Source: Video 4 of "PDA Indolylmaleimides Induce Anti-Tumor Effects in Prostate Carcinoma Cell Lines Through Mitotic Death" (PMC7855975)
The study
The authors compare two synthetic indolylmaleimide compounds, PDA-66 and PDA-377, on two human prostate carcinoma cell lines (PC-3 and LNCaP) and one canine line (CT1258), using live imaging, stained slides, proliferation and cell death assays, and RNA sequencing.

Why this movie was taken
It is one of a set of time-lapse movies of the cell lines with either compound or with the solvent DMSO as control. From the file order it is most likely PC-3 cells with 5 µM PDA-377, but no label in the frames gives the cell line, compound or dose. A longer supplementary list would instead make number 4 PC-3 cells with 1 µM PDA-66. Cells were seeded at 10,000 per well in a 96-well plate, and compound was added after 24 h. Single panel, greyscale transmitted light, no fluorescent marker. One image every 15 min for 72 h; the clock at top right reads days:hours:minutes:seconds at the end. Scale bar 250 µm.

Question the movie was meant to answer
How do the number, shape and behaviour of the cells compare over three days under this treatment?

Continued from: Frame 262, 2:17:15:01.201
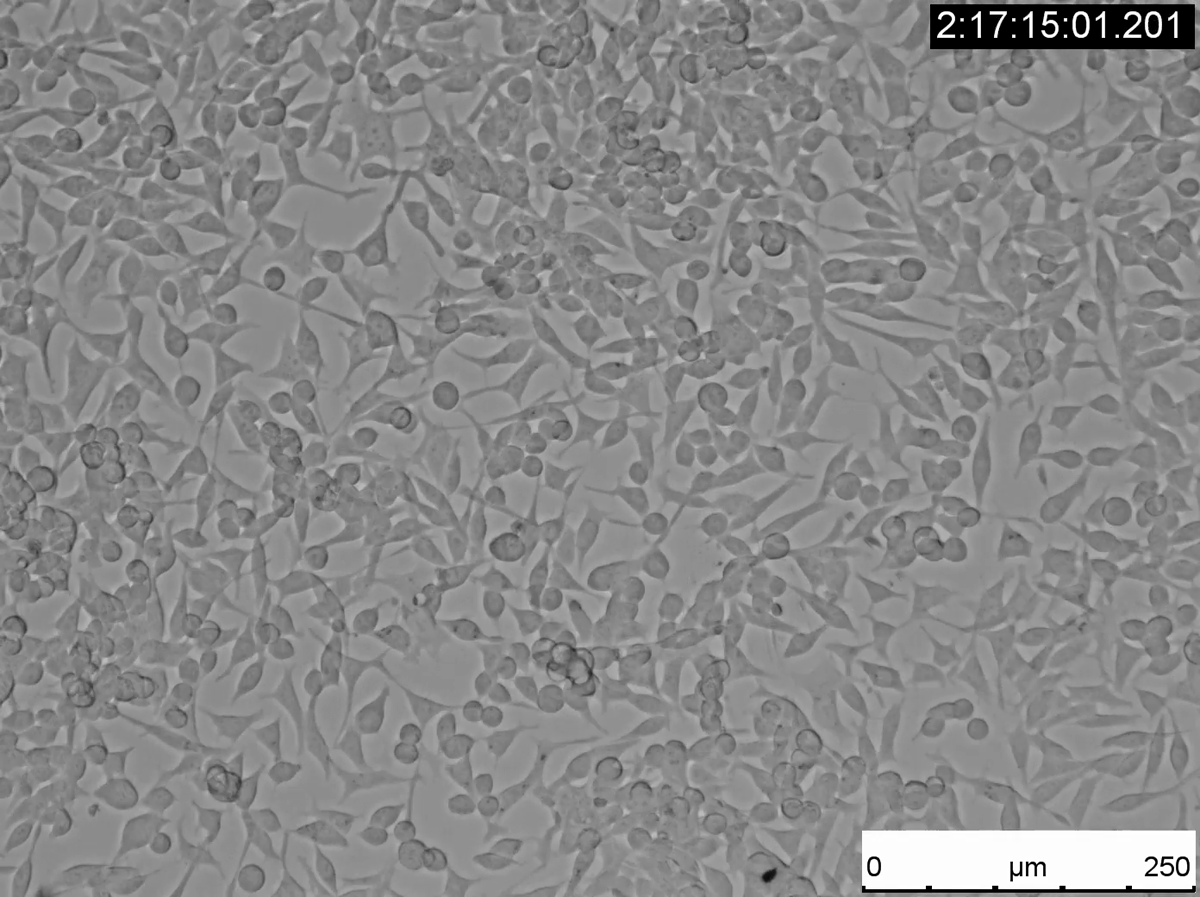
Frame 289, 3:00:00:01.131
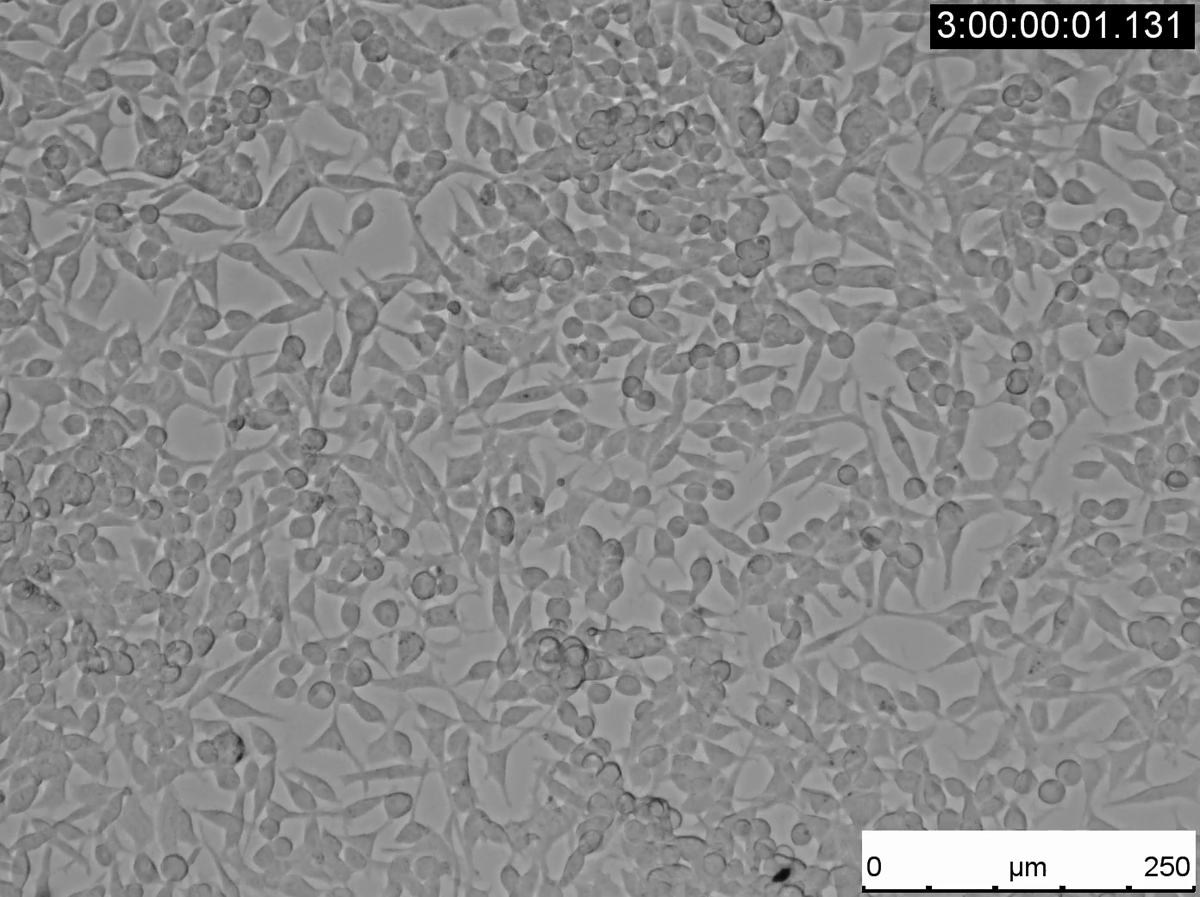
The population is still growing as the three days end: cells have spread into several gaps and piled into raised clusters, though open substrate remains. Mitosis also still completes quickly. The teardrop-shaped cell that rounded left of centre is two cells by 2 d 17 h 45 min, half an hour later. Near the centre, a large, smooth round cell at 2 d 23 h 15 min is replaced within 30 min by two smaller touching cells, as cytokinesis predicts.

Failure remains local. The large granular cell left of centre is undivided to the end, too long for an ordinary mitosis; engulfed material or arrest both fit. Above it, a dense body much smaller than a cell appears by 18 h 30 min and persists, probably an apoptotic remnant. The lower-centre clump keeps its smooth round profiles for nearly seven hours, which favours poorly attached cells over short-lived apoptotic blebs.

Overall, a count of cell bodies rises from about 180 to at least 760, a doubling in roughly 34 h, with scattered failed divisions and deaths. The study's other movies help as a yardstick, though their conditions are also unlabelled: two expand about sixfold like healthy cultures, while three barely expand and fill with dead cells. This one behaves like the healthy ones, so it may even be a solvent control.

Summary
These carcinoma cells, of an unlabelled line, grip plastic through adhesions, push out actin-based protrusions and round up to divide. At the start they form a sparse layer of spread, spindle-shaped or multipolar cells, with scattered round cells and small clusters. Within nine hours single round cells give way to pairs, and by 13 h 45 min one pair has respread, so division and readhesion work.

The layer fills steadily through 1 d 3 h, 1 d 22 h and 2 d 8 h. By 3 d it is dense, with raised clusters and some open substrate. In the divisions that can be followed, rounding to two cells takes about 30 to 75 min, early (11 h 45 min) and late (2 d 16 h 30 min, 2 d 23 h 15 min) alike.

A minority behave otherwise. A giant cell rounds at about 1 d 12 h 30 min, pinches into lobes at 1 d 17 h and collapses back into one body. Some round cells lie undivided for many hours, and several of these later respread or divide. A few cells die, one of them by swelling and bursting (1 d 13 h 15 min to 1 d 16 h).

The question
The movie answers partly. Counted cell bodies rise from about 180 to at least 760, more than fourfold, a doubling in roughly 34 h; the final figure is low because crowded cells overlap. Shape stays mixed: spread and elongated cells persist, while small round cells and clusters become more numerous (compare 0 h, 1 d 22 h 30 min and 3 d). Behaviour includes motility, fast successful division, scattered prolonged rounding and limited death.

This argues against mitotic block or mass killing under whatever condition was filmed. The study's other movies are unlabelled too, but the first and seventh expand about sixfold, whereas the second, third and fifth barely expand and fill with dead cells. This movie sits with the first kind. Its cells are smaller and more compact than those of the first three movies, and look more like those of the fifth. If the files run control, then the two compounds, for each line in turn, this would be the solvent control of a second line, perhaps LNCaP. That is a guess, and a weak dose remains possible. A small slowing or a slightly raised failure rate could not be excluded without a matched control.

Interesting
1. The giant cell stays round for about four hours, furrows into roughly three lobes, then fuses back within 15 min and respreads as one cell (1 d 12 h 45 min to 1 d 18 h 15 min). Multipolar, failed cytokinesis in an already polyploid cell fits better than silent mitotic slippage. I am fairly sure it did not divide, but not that treatment caused it. Test with H2B and tubulin reporters, centrosome staining and solvent controls.

2. Long rounding and mitosis are mostly different states here. One cell lies round for twelve hours and respreads undivided (5 h 15 min to 17 h 45 min), while a spread cell rounds and divides within half an hour (1 d 1 h). Weak integrin adhesion, or cell-cell contact outcompeting it, could explain the first. My confidence is moderate. A mitotic marker such as phospho-histone H3, or an H2B reporter, would tell how many round cells are in mitosis; counting round cells alone would mislead.

3. Some cells carry internal rings or granules, yet a granular one divides normally and its granules appear in the daughters (2 d 7 h 45 min to 2 d 8 h 45 min). They could be engulfed neighbours or debris, or vacuoles. My confidence is low. Mix two differently labelled populations, image them in confocal stacks, and add a lysosomal dye.

